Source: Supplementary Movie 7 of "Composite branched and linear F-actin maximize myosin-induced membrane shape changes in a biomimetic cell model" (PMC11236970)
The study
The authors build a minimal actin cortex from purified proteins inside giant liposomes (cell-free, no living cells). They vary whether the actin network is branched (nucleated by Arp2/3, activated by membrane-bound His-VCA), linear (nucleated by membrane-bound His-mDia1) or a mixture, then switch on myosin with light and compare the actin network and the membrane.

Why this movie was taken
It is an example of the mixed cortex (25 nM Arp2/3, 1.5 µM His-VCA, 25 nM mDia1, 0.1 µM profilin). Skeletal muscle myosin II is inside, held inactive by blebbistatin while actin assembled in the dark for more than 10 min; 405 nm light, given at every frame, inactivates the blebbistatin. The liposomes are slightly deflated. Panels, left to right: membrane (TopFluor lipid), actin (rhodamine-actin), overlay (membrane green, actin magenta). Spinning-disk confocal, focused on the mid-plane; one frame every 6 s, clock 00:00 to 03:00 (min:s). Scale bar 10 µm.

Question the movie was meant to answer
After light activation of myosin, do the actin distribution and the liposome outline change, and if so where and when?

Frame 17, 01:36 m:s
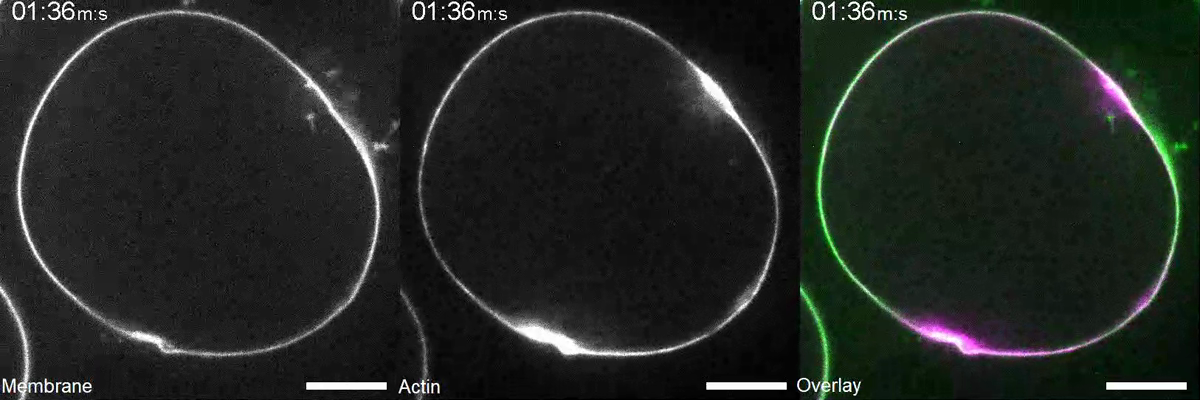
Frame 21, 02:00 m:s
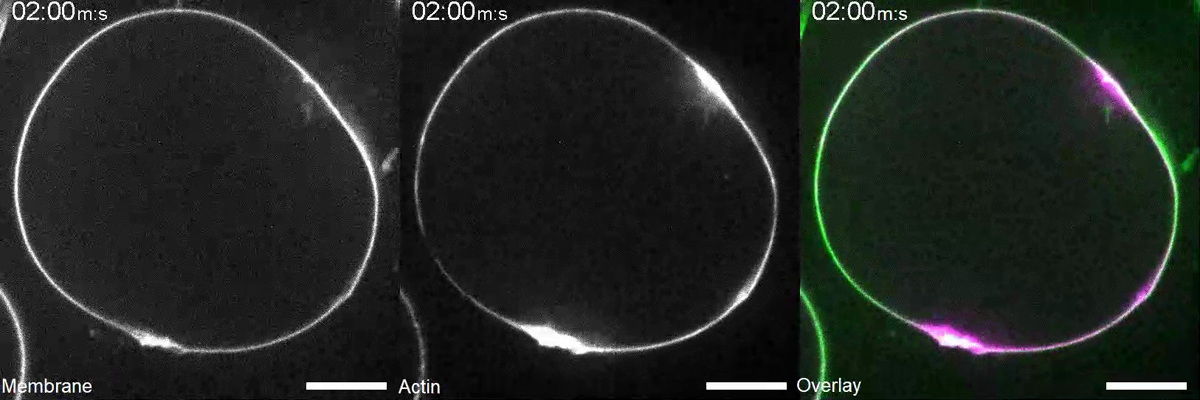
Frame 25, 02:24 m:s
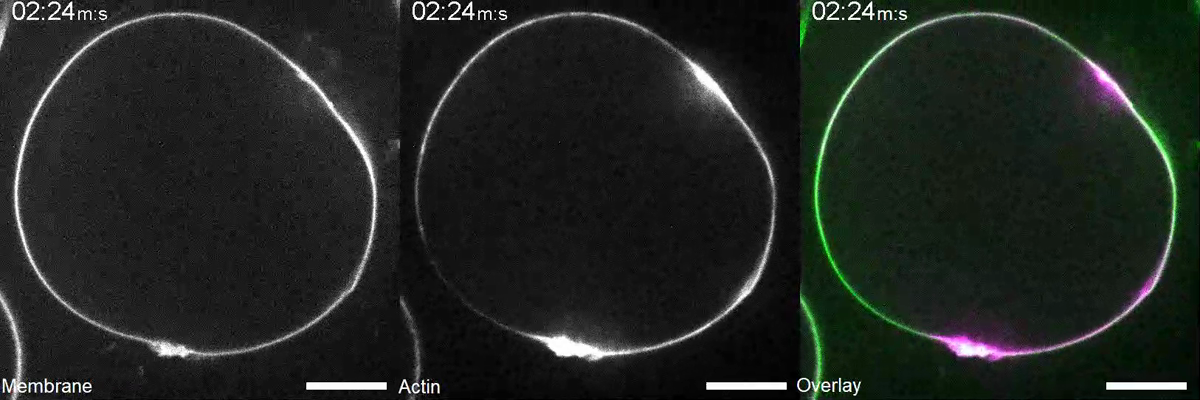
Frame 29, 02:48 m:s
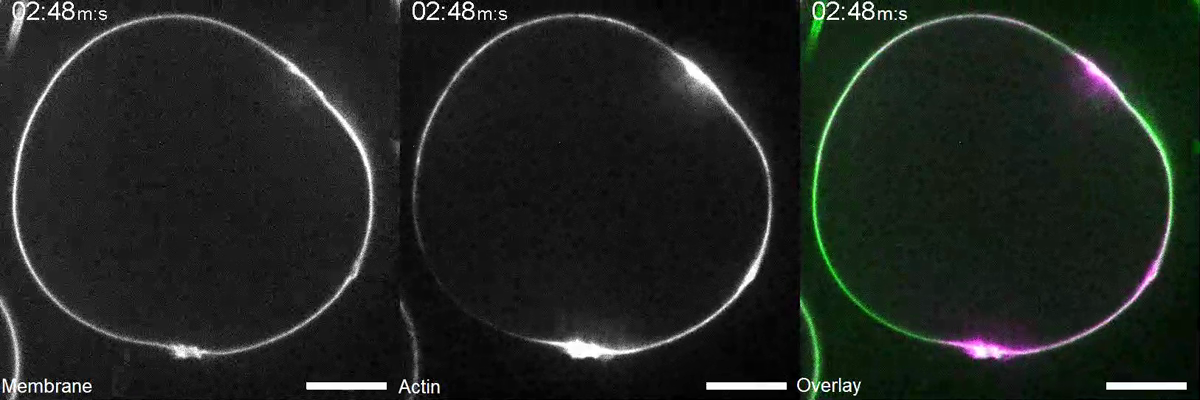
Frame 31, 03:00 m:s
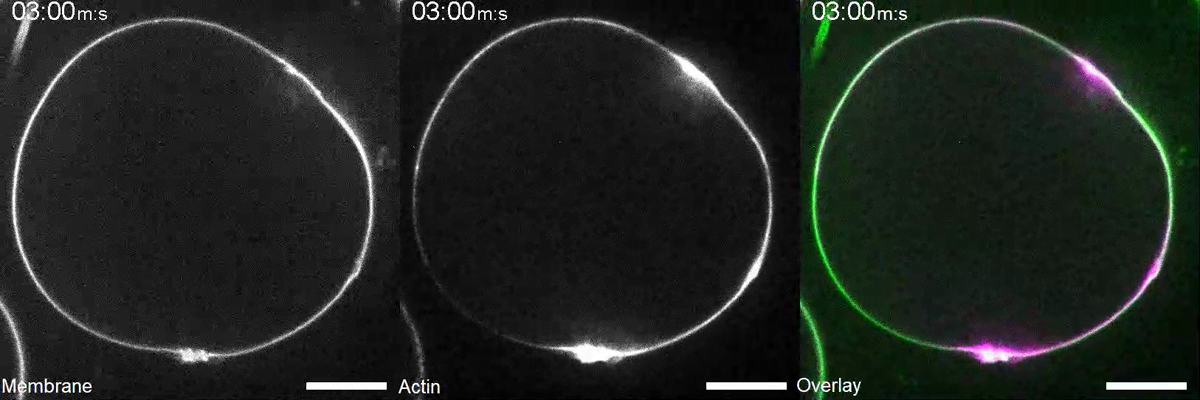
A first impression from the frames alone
The collapsed lower focus acquires a scalloped outer edge with beaded lipid and actin pockets. Seen: from about 02:06 the outer margin of the dense actin is uneven, with small outward bumps, and the coincident bright lipid looks like a short row of blobs. The pattern travels with the focus. Inference: contraction of a membrane-attached network could buckle excess membrane into several small folds or buds, some pointing outward and filled with actin, unlike the broad inward indentation at the upper focus. A single fold seen obliquely, or saturation and blur of a bright patch, could mimic this.

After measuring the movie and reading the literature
Lumpy lipid patch where vesicle actin collapses
In one vesicle, the membrane beside one collapsed actin spot becomes a bright two-lobed patch that moves with the spot, which may be folded membrane, although the folding itself was not resolved.

What cannot be settled comes first. Folding, buds and actin-filled pockets need a z-stack, unsaturated actin and lipid photobleaching; myosin as cause needs a mixed cortex left inactive. None is available here.

What is seen is one patch in one liposome, at 1 of 2 measured foci. As actin collapses at the lower wall, lipid brightens to 3.2-3.6 times the contour median. Two lipid lobes are present in 12 of 12 frames from 01:54, not a longer row of beads, and they move about 5.4 µm with the focus from 02:06 to the end. The lipid edge is rougher (221-290 nm) than at the upper focus (44-91 nm), and mostly follows the actin edge. Since the pattern moves with the focus, codec blocks do not explain it; membrane saturation is minor, while actin is badly saturated.

Several measurements weaken the first reading. Roughness was already 213-253 nm at 01:24-01:36, when the edge is a single step, so it does not prove scallops; the early baseline is contaminated by an external lipid dot; and the upper focus has a rough actin edge too, 90-195 nm. Lobe spacing decreases overall but not smoothly. Excess lipid near the patch falls from 9.5 to 6.5-7.6 µm as it narrows, so storage of a fixed amount of membrane is not supported.

Gathering of slack, attached membrane into a few folds remains the likeliest explanation, at about 60% (inference). A single oblique fold or tilted sheet is a serious rival. Debris may add to the rightmost bump. Actin bleed-through looks small but was not cleanly calibrated.

The exact pattern appears in 0 of 3 other mixed-cortex movies. Movies 8 and 9 show, by eye, a rounded pocket or a fold turning into a lipid blob at the focus, but beside neighbours or debris. The 2 single-nucleator movies keep smooth outlines, yet the mDia1-only focus also has raised lipid. That is far too few to link the pattern to cortex type.

The paper already attributes deformation to slack membrane, and the authors told a reviewer that it wrinkles rather than forming nanotubes. Supplementary Figs 3-5 show kinks and folds at foci without comment. Contracting actin domains that invaginate vesicle membranes are known. What remains new is a small detail: a two-lobed lipid patch travelling with one actin focus.

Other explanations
1) One fold or a tilted sheet seen obliquely (about 25%): for, lower-left wall lipid is fuzzy in frames 7-14, the edge begins as one step in frames 15-17, and the smooth-edged upper focus region also reaches 3.4x lipid; against, two persistent maxima. 2) Adhering external lipid debris (about 10%): for, debris drifts nearby and a lipid-only dot moves along the wall from x about 240 (frame 8) to 195 (frame 20) and is then lost, so it could feed the rightmost bump; against, the lobes at x=142 and 161 formed while it was still separate. 3) Actin bleed-through (about 5%): against, luminal actin at 95 grey coincides with lipid only 2-6 grey above background in frames 1-2, and saturated lower actin in frames 9-13 with lipid 104-120, versus 178-188 in frames 22-31; limits, later luminal masks gave lipid up to 72 (near-wall pixels included) and whole-disc slopes were 0.27-0.41, so the coefficient is not cleanly measured, and actin above saturation is unknown. 4) Codec or display artefact (under 5%): the pattern moves with the focus.

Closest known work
Nearest opened: PMC11236970 (source): same system, local deformation and 'wrinkling' by slack membrane; left as new is only the two-lobed lipid patch moving with one focus. PMC5915599 (passages read): VCA/Arp2/3 cortex with myosin II in GUVs; actin domains contract from 5 to 3.2 µm, small invaginations in 52% of vesicles and fission at higher capping protein; inward, and no lumpy lipid patch in passages read. PMC12139798 (preprint, passages read): single or multiple blebs from actomyosin liposomes. Abstract only: PMC6018151, buckling contractile actomyosin sheets without membrane; PMC8832490, actomyosin pulling nanotubes from GUVs.

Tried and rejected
Cubic-fit edge roughness was replaced by polar edges because of dropouts and the external dot. One zoom crop cut off the patch. Lipid at the actin peak did not discriminate between movies: Movie 6 1.68x (below its own 95th percentile, 2.01), Movie 8 2.3-2.8x (95th percentile 2.2-2.4), Movie 9 2.0-3.6x (1.9-3.2; already 3.6x in frame 2), mDia1-only Movie 4 2.7-3.5x (1.6-2.6), Arp2/3-only Movie 2 1.08x in frame 21 but 2.48x in frame 1; neighbours contaminate several contours. Membrane conservation was tested and not supported.

